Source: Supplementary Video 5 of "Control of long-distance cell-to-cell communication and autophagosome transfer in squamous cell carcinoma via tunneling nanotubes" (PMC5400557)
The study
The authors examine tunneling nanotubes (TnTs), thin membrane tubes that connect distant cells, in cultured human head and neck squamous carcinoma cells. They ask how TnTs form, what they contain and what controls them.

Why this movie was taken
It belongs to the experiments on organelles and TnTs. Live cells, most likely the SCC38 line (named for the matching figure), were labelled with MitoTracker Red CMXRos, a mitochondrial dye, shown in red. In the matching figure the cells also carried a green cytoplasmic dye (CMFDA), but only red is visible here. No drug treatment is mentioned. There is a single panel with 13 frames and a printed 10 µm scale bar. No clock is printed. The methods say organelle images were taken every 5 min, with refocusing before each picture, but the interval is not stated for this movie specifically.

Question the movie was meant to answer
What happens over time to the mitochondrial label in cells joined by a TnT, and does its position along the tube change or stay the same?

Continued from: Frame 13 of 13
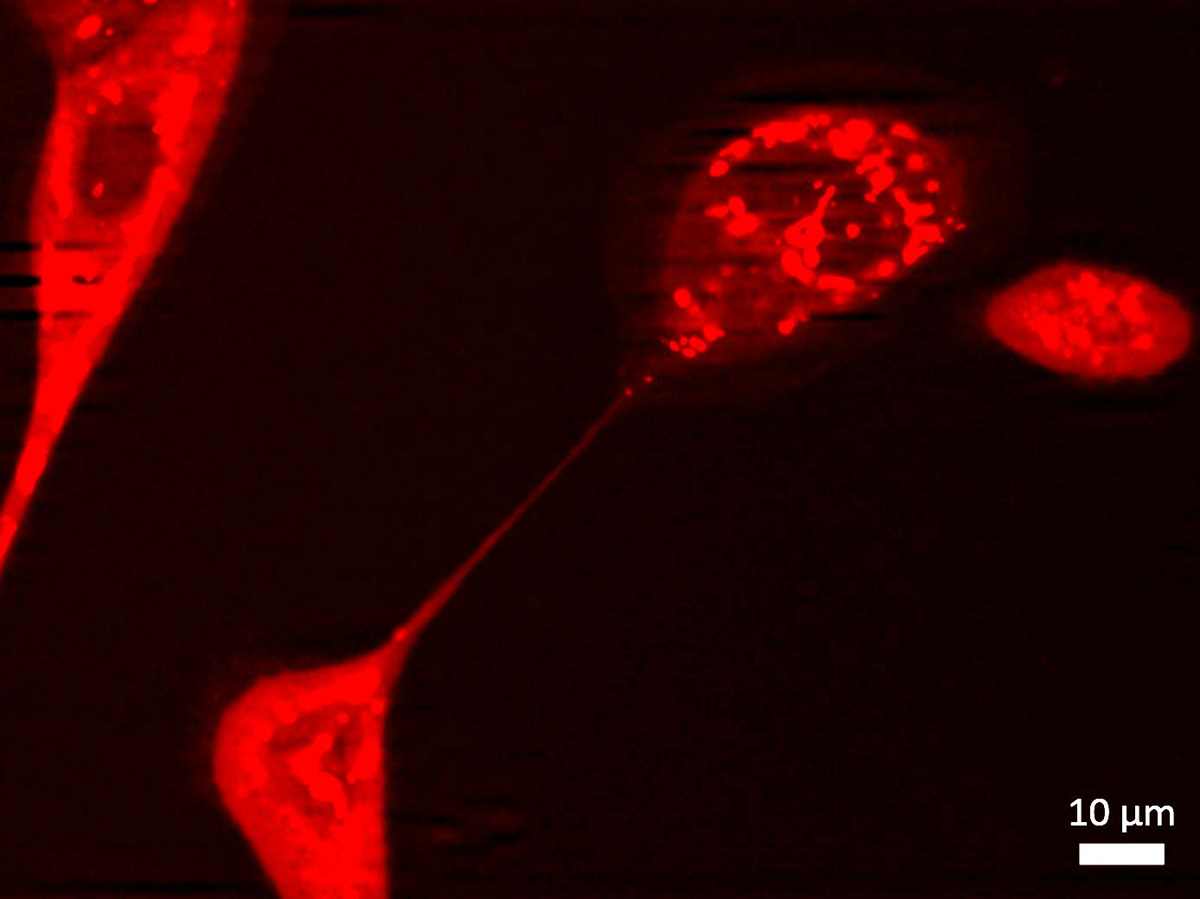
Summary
Two carcinoma cells stay joined by a roughly 40 µm nanotube, and mitochondria-labelled bodies withdraw along it into the upper cell's base region without visibly passing between cells. At the probable 5 min interval, the movie spans about 60 min; the last image is most likely out of order and belongs between frames 9 and 10, about 45 min. At 0 min one body, probably a mitochondrion, lies alone in the tube, about 30 µm from the lower cell's corner. It retreats toward the upper cell, appears as two spots by about 25 min, and reaches the tube's mouth by about 30–35 min. The leading spot is inside the outline of the upper cell's thin base by 40 min, and both are by 60 min. The retreat is about 12 µm relative to the lower corner, near 0.2 µm/min, while the upper cell's base mitochondria withdraw roughly 8 µm. From about 35 min the lower corner is drawn out by 4 µm. Tension and withdrawal within the base probably explain much of the motion, with local motor or actin transport adding some. The upper cell's thick centre compacts while its thin margin stays spread. Mitochondria in both cells become shorter and rounder, most abruptly below.

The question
The position of the mitochondrial label along the tube changes, and in one net direction. The isolated body in frame 1 lies closer to the upper cell in frame 5, is two spots in frame 6, has its leading spot inside the upper cell's base in frame 9, and has both there in frame 12. The distance from the spot at the lower cell's corner grows from about 30 µm to 42 µm for the trailing spot, so drift of the whole tube cannot explain the change. The apparent return in frame 13 is probably an ordering error: every cell, including unconnected ones, goes back with it to positions between frames 9 and 10. No labelled body is seen crossing from one cell to the other. Sparse sampling, refocusing and changing display brightness leave unresolved whether one mitochondrion divided, whether the spots entered the base cytoplasm or still lay in tube above it, and what moved them. CMXRos can also label structures other than mitochondria [PMC10917768].

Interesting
The linked cells fragment their mitochondria unequally: the lower cell's filaments are rounded by frame 3, while the upper cell keeps a looped filament to the end. This could mean different sensitivity to light or dye stress; irradiated CMXRos can depolarise mitochondria [PMC6009383]. I am moderately confident of the difference, less of its cause. Reduced illumination, TMRM and Drp1 inhibition would test it.

The lower cell's diffuse signal stays stronger than the upper cell's, and the tube's signal fades upward. The tube may be closed or too narrow to equilibrate dye quickly, though cell thickness could produce the same contrast. Confidence is low. Photoactivating a cytoplasmic protein in one cell, with electron microscopy of both ends, would test continuity.

The bodies move more slowly than the mean of about 1 µm/min reported for microtubule-dependent mitochondria in cardiac-cell nanotubes [PMC5833423], and late in the movie the lower corner and tube spots advance the same way. The tube may be hauled in under tension rather than serving only as a motor track, but lower-cell protrusion could also move the corner. Confidence is low. Laser-cutting the tube and measuring recoil, with and without myosin II inhibition, would test it; membrane and fixed-substrate markers would control for drift.

